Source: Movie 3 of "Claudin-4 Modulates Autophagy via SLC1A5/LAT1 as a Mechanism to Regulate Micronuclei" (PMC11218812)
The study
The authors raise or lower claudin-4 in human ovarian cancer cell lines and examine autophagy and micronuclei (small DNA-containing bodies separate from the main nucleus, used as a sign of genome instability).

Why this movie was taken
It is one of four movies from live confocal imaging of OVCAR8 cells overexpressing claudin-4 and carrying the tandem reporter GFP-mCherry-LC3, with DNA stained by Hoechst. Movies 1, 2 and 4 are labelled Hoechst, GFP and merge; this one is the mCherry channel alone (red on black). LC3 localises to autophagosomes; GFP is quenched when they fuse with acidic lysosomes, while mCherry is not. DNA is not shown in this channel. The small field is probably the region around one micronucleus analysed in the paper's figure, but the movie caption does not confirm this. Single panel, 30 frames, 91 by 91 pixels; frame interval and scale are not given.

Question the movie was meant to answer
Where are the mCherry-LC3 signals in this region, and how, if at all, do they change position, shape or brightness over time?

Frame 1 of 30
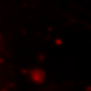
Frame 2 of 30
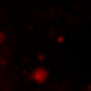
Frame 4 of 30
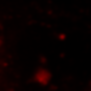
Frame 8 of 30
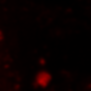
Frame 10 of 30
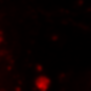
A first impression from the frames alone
The body could be engulfed material from another cell instead of the host cell's own micronucleus. Frames: one very bright body, about 5 µm across by the notes' scale, sits in a region with few and dim LC3 structures, while a reporter-rich region, probably another cell, lies close by. The body is already fully loaded at frame 1 and no delivery into it is confirmed. The companion movies, as reported in the notes, add a round DNA signal and a local lack of GFP. Established: engulfed apoptotic fragments can carry DNA, sit in acidic phagolysosomes, and recruit LC3 (LC3-associated phagocytosis); mCherry tolerates acid better than GFP. Inference: a fragment of a high-expressing cell taken up by a low-expressing one would give all these features without micronucleus autophagy. A host micronucleus in an autolysosome remains at least as likely.

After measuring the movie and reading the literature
Origin of a red DNA-stained body stays unknown
One 5-micrometre body in one ovarian cancer cell is filled with an autophagy marker and stains increasingly with a DNA dye during the movie, but no test recorded here shows whether its contents came from the cell's own nucleus or from another cell.

Origin cannot be tested here: lineage, tagged donor DNA, lamin, LAMP1, a membrane marker and depth are all missing, and the evidence is one body in one field. The companion movies are channels of that field.

What is seen is clear. A compact mCherry-LC3 body about 5-6 µm wide persists in 30 of 30 frames, coincides with a Hoechst disc of similar width, and lies in a GFP dip in 29 of 30. It resembles a large degradative vacuole; acidity and DNA identity are inferred.

The finding rests on contrast between a bright body in a poor expresser and a rich neighbour. That contrast is partly real. Host puncta rival the body's peak in only 3 of 30 frames, although they reach half of it in 14. But the host does express the reporter (GFP 33-42 against 4-8 outside), and the body is about 4-8 times redder than the neighbour's mean, so carried-over cytoplasm would still need concentrating. Brightness therefore does not identify a donor.

The claim that the body was fully loaded at frame 1 holds only for mCherry. Hoechst in the body rises from 13 to 46 while the nucleus rises about 1.2-fold. Against a biological reading, mCherry, Hoechst and the GFP dip change together in frames 1-12 (mCherry-Hoechst rho 0.69), which a focus change would produce. In frames 13-30 Hoechst keeps rising without mCherry (rho -0.22), so focus alone is a poor account there; acid trapping, staining or differing depth remain open. The test for trapping in small puncta was inconclusive, and those puncta show no GFP deficit, so they are not shown to be the same kind of vesicle.

Also against host micronucleus: by eye the body is larger than most micronuclei boxed in Fig. 1. Against foreign material: no uptake or dying donor was seen, and Hoechst is dim for a fresh condensed fragment.

The source paper shows this body in Fig. 2G-H as a micronucleus enclosed by an autophagosome, and its kymograph displays the dim early Hoechst. I found no discussion of uptake from another cell. LC3 on micronuclei and LC3 homologues in corpse phagolysosomes are both known, so both origins are plausible.

Verdict: observation partly confirmed; interpretation undecided. Host nuclear DNA in a vacuole about 0.45, mostly trapped dye about 0.2, engulfed foreign material about 0.17-0.18. Mixed cultures with differently tagged histones, followed from mitosis in depth, would decide.

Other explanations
1. Engulfed fragment of another cell (the finding), about 0.18. For: size, filled lumen, GFP dip, brighter neighbour beside it, few equally bright host puncta (3 of 30 frames); uptake of tumour apoptotic bodies by fibroblasts is reported (abstract) and LC3 homologues enter corpse phagolysosomes. Against: 0 uptake events and 0 dying donor cells seen; body much redder than neighbour cytoplasm, so carry-over alone is not enough; Hoechst only 0.08-0.27 of the nucleus, unlike a fresh condensed fragment, although a digested one could be dim.

2. Lysosome-like vacuole whose Hoechst is mostly trapped or non-DNA stain, about 0.2. For: Hoechst still rises in frames 13-30 without mCherry; basic lipophilic compounds in general accumulate in lysosomes (abstract). Mixed test: isolated mCherry puncta have a small Hoechst excess, mean 1.9 against 0.2 in 874 random positions (P 0.006, repeated puncta so not independent), but the median is 0.44 against 0 and there is no relation to mCherry brightness (rho -0.17, P 0.41). This neither supports nor excludes trapping.

3. Focus change as a contributor to the Hoechst and GFP change, about 0.6 for frames 1-12. For: mCherry, Hoechst and GFP dip co-vary there. It does not by itself explain frames 13-30, unless the stained contents and the mCherry lie at different depths.

4. mCherry bleed-through into Hoechst as the main source: unlikely, because in frames 13-30 the two are uncorrelated and the brightest isolated puncta have almost no Hoechst excess (0.44 units at mCherry 95 and 71). A small contribution is not excluded.

5. Micronucleus merely coated by LC3: less likely, since mCherry peaks at the centre with no rim, but one plane and blur limit this.

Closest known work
Nearest opened: PMC11218812 (source): the same body, read as a micronucleus enclosed by an autophagosome. New beyond it: only the measured Hoechst rise and late GFP dip (visible but uncommented in its kymograph) and the note that origin is untested.
PMC5596573 (opened, passages): LC3 colocalises with micronuclei in cancer cells; LC3 or Ulk1 knockdown raises micronuclei. Same association; no lineage or uptake test in what I read.
PMC2360754 (opened, passages): DNA transfer by uptake of apoptotic bodies; no LC3 reporter in what I read.
PMC11581207 and PMC8769646 (opened, passages): LC3 homologues inside corpse phagolysosomes in C. elegans, by a non-autophagic route or by autophagosome fusion; worms, known corpse.
PMC3344932 (abstract only): tumour apoptotic bodies with viral DNA taken up by human fibroblasts.
PMC5813257 (abstract only): LC3 on single membranes in engulfment.
PMC3838419 (abstract only): basic lipophilic compounds in lysosomes; Hoechst not named.

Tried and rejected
My own earlier point that host puncta match the body in brightness was narrowed: 3 of 30 frames, apparently one punctum. My earlier point that mCherry and Hoechst are decoupled was narrowed: true in frames 13-30, not in frames 1-12, so bleed-through is 'unlikely as the main source', not excluded. General bleaching or lamp drift: not seen in the field; the nucleus rises about 1.2-fold. Plain carry-over of neighbour cytoplasm: unlikely on mCherry brightness. GFP dip as chance texture: disfavoured in 29 of 30 frames. Hoechst trapping in small puncta: inconclusive. Delivery: puncta touch the body in frames 1-18, but fusion cannot be resolved in one plane. Two early scripts failed on image shape and were corrected.

